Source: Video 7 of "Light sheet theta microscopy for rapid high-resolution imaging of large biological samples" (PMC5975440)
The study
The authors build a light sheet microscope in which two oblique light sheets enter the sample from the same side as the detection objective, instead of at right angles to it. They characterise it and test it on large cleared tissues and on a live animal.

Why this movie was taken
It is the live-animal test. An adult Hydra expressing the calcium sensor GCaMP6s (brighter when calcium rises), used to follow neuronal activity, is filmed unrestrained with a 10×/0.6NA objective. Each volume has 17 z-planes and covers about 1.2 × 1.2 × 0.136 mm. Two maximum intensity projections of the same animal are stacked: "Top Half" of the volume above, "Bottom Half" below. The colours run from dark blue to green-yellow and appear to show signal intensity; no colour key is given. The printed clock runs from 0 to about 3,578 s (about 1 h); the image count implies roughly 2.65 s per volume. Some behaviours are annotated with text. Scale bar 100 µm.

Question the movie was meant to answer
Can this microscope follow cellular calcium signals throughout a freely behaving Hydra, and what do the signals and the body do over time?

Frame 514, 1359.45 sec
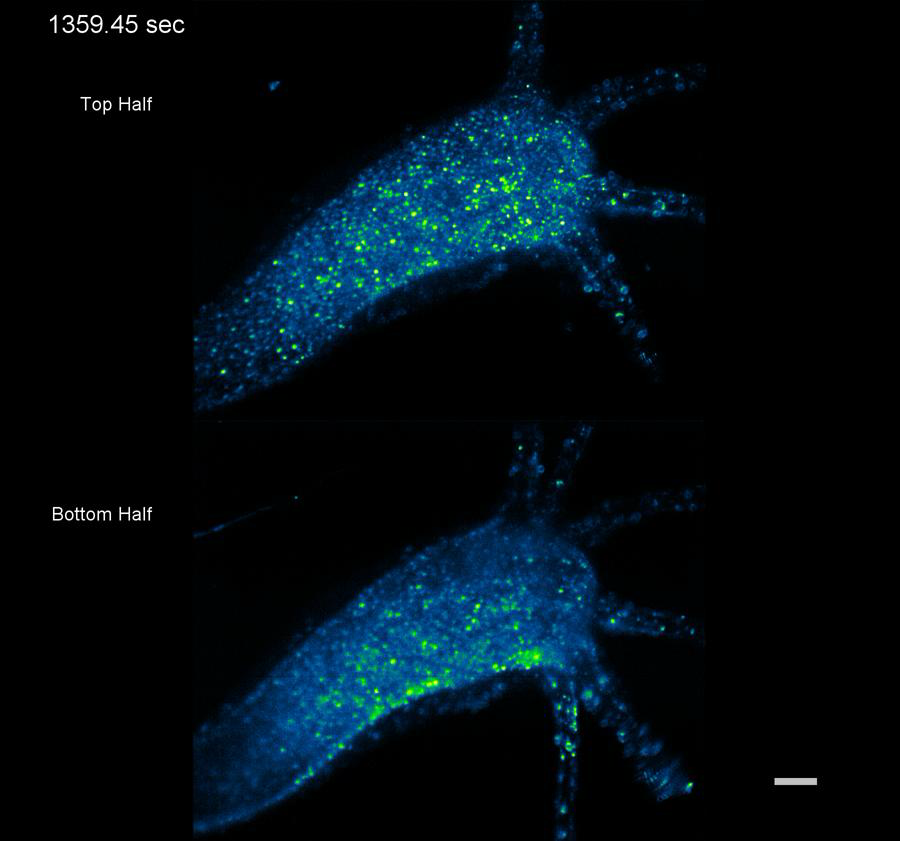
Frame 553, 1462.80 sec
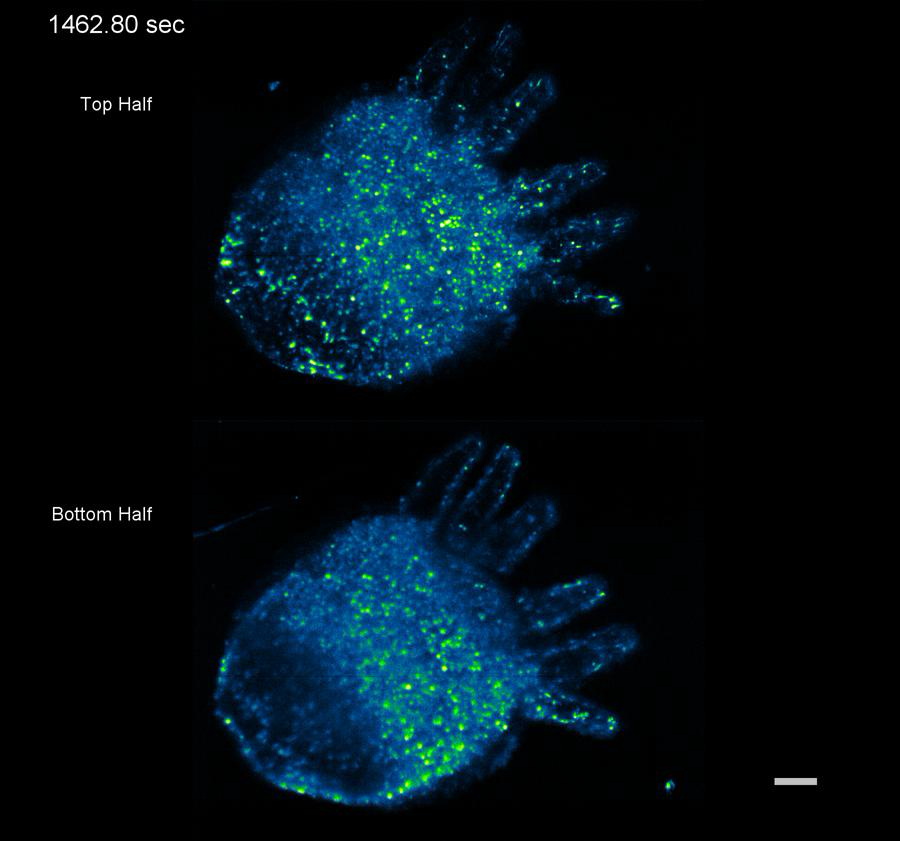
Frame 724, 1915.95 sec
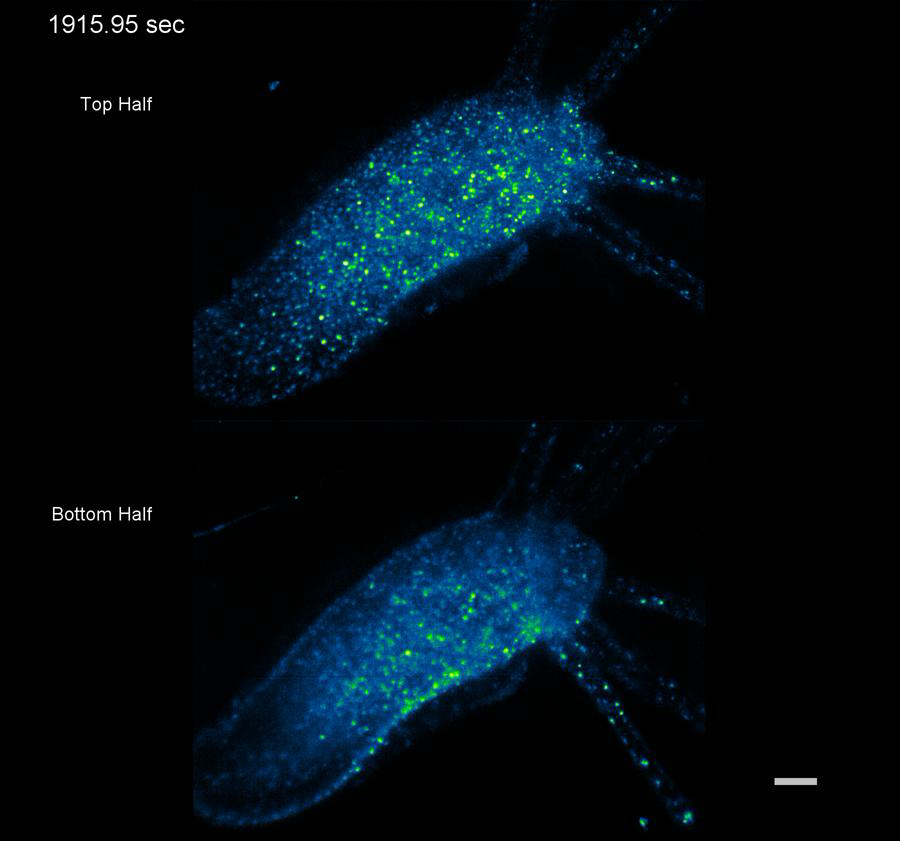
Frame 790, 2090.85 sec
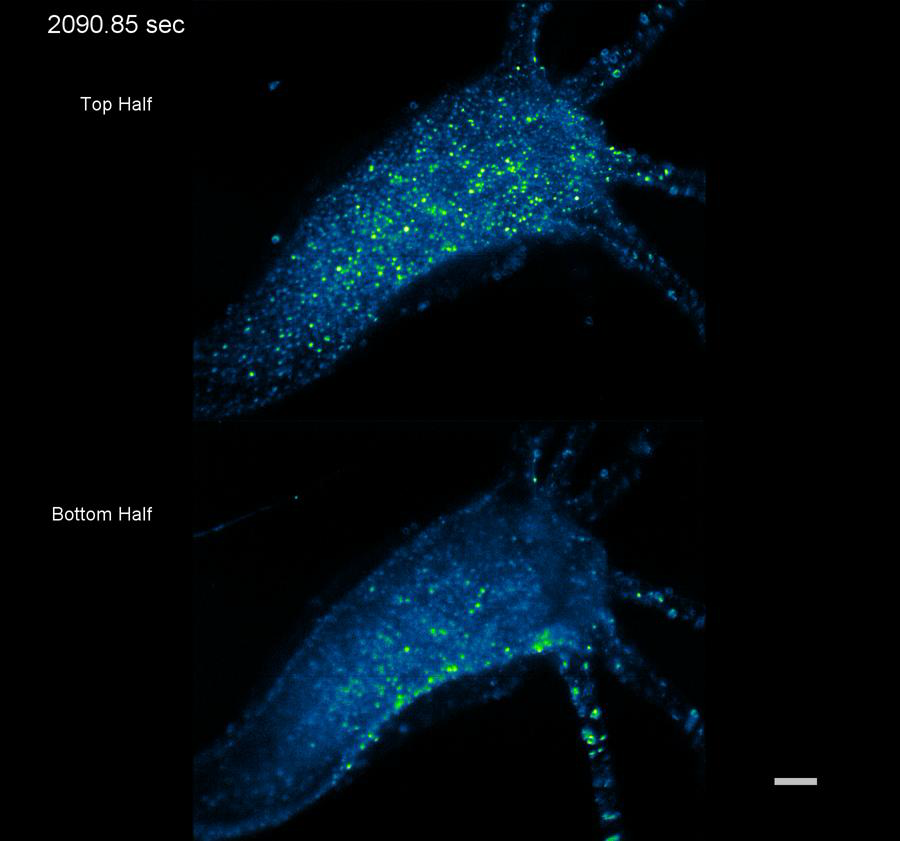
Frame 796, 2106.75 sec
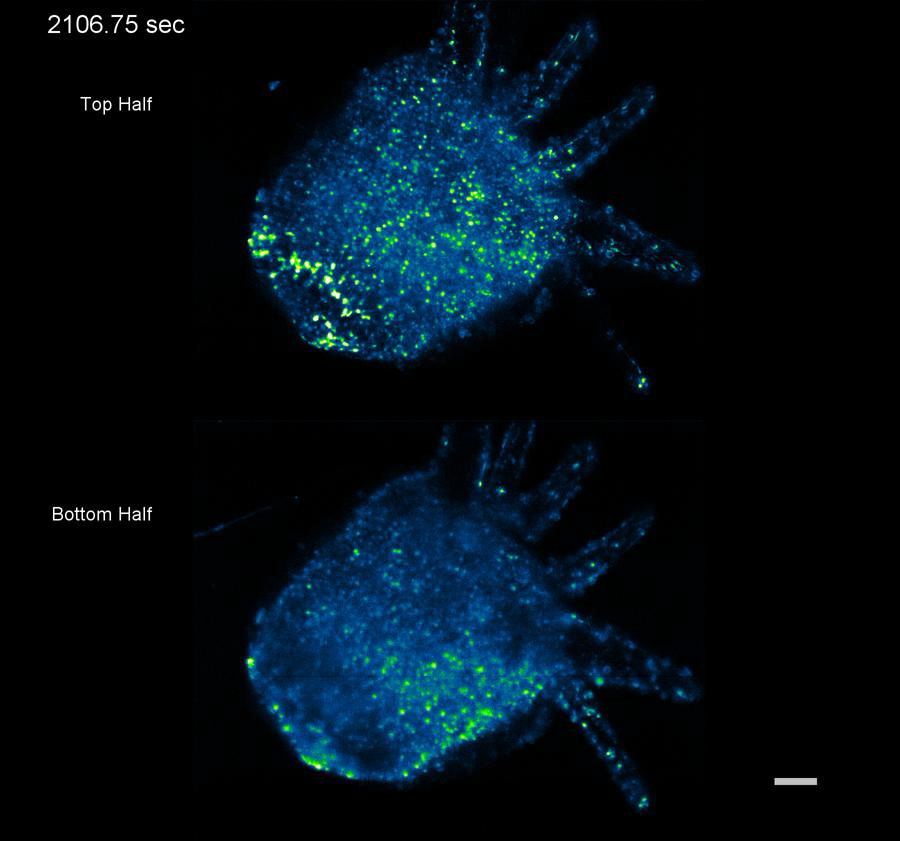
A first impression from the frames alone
Both long extensions end with head and tentacle movement before the column collapses, unlike contractions in which the foot lights first. Seen: at 1359 s (frame 514) the column bends and the tentacles have shifted, with one appearing doubled; by 1367 s the animal is shortening with streaked bright foot cells. At 2091 s (frame 790) a crease lies under the head and the tentacles are thicker and swung, and full contraction follows within about 8-16 s. By contrast, at 469 s and 3116 s foot cells brighten while the tentacles are still mostly outstretched. Inference: there may be two routes into a contraction, a head- or tentacle-led one after long extension and a foot-led one otherwise. The foot is outside the field in both head-led cases, so it may already have been firing.

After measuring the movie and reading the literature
Tentacles shorten before collapse after long stretches
In one filmed Hydra, both very long stretches that ended on film (2 of 2) closed with tentacles thickening and swinging 8 to 32 seconds before the body collapsed, but the foot was out of view, so the film cannot show which end started it.

A Hydra polyp alternates slow lengthening with rapid longitudinal contraction. In this one-hour recording of one animal, two lengthenings went much further than usual before collapse (473 and 461 px, against about 327-405 px). The first reader proposed that these two collapses begin at the head and the others at the foot.

What decides that proposal cannot be tested here: the foot is outside the field in both cases, and cell types are not separated.

The observation itself holds in 2 of 2 completed long extensions. In the first, tentacles brighten, thicken and swing from 1336 s while the mid-column is quiet; collapse falls between 1359 and 1367 s. In the second, a tentacle swings from about 2067-2075 s, tentacles brighten at 2083 s, and collapse falls between 2091 and 2099 s. By the same brightness measure, 0 of 12 other collapses show it, although three of those baselines are disturbed. Peak spot brightness does not rise, so I read this as tentacle shortening, not proven neuronal firing.

Several measurements count against a clean head-led class. Of four isolated tentacle brightenings, only two were followed by contraction within 32 s; tentacle motion alone is common and usually leads nowhere. At an ordinary contraction, head and tentacles moved one sample before the foot flash (1026 s). In the authors' full-rate traces, both tentacle-base cells led the aboral cells by about 10-14 s in one of three ordinary contractions, the very one cited as foot-led. Foot and tentacle changes otherwise fall within about one volume, and scan order affects what is seen.

I also found a sudden outward jump of the basal column, head still, before each tentacle brightening and again near the end of the film. It suggests that the foot end may act first. But six similar, smaller jumps in shorter columns had no foot flash within 47 s, and some tentacle motion came before the jump in the first episode. It remains a lead.

The source paper tracked cells only for the first ~500 s and does not analyse these episodes. The nearest published description has somersaulting open with elongation accompanied by tentacle movements, then contraction; foot-first bursts and light-driven early head activity are both reported. The economical reading is a familiar behavioural prelude. What remains new is two timed examples. Filming the whole polyp, basal disk included, at several volumes per second would decide the starting site.

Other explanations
These are not all mutually exclusive.

1. Two initiation routes, head-led and foot-led (first reader), about 20%.
For: 2 of 2 against 0 of 12 for tentacle brightening.
Against: in 1 of 3 Video 8 contractions, the 469 s one cited as foot-led, green steps up at about 458 s and cyan at about 453-458 s, with blue and yellow rising at about 470-476 s. Head movement also led by one sample at 1026 s. The classes are therefore not clean.

2. Foot fires first, unseen, about 40%, compatible with the best explanation.
For: the body crosses the field edge; PMC8144215 finds only the peduncle circuit firing at burst onset; a basal patch lights at 3562-3570 s.
Against: no such patch in the visible base before A or B; the tentacle lead of 8-32 s is long compared with sub-second network delays.

3. Excitation light acting on head neurons, about 10%.
For: PMC8144215 reports early tentacle-base and neck firing under blue light.
Against: illumination ran throughout, yet the clear lead is limited to long extensions. No light control exists.

4. Coincidence of common tentacle movement with a due contraction, about 20%.
For: 25 samples have tentacle motion with a quiet column, in roughly 19 bouts by my reading of the list; only about 5 precede or meet a foot flash within 40 s.
Against: several tentacles thickened together in A and B.

5. Motion or scan-order artefact. Explains streaks and part of the 469 s contrast: Top Half shows the foot lit while Bottom Half does not in one volume. It cannot give leads of 8-32 s.

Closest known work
Nearest: PMC5922975 (passages opened). Same: somersaulting typically begins with elongation accompanied by tentacle movements, then contraction. Left as new: per-event lead times (24-32 s and 8-16 s) in two episodes, with calcium-sensor images and no completed somersault.

PMC8144215 (opened): peduncle circuit alone fires at the first spike of contraction bursts; tentacle-base and neck neurons fire early under blue light. Same: both foot-first and head-first onsets exist. Differs: no link to extension length.

PMC8324302 (passages opened): distinct oral and aboral networks; tentacle pulses distinct from bursts. No ordering after long extension in the passages read.

PMC7452734 (passages opened): elongation-contraction cycle; locomotion starts with foot detachment. No tentacle lead in the passages read.

PMC10770230 (passages opened): behavioural review; no onset order found.

Classic electrophysiology (Passano, McCullough, Rushforth, Josephson) was not read, so absence from print is not established.

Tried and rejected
- First edge-contact measure failed; replaced with raw edge columns.
- The 98th percentile of tentacle brightness does not rise in A or B, and the tentacle mean also holds at 110-114 during parts of 2770-2860 and 3000-3110 s without a contraction. The brightness measure is therefore a proxy for thickness, density and focus, not proof of neuronal firing.
- Basal jump as a general trigger: 0 of 6 still-head jumps in shorter columns had a foot flash within 47 s, against 2 of 2 completed long extensions (40 and 47 s). Its size threshold (4.5 px) was chosen after seeing the events.
- Tentacle motion precedes the jump in A: decorrelation 0.64 at 1304 s, 0.90 in the lower tentacle at 1296 s.
- A resolvable foot-first margin in ordinary contractions: at 2.65 s, foot and tentacle changes fall within about one volume of each other.
- Baselines before 318, 1455 and 2910 s are disturbed by preceding activity, so those three of the 12 comparisons are weaker.
- The main file could not be opened at full rate.

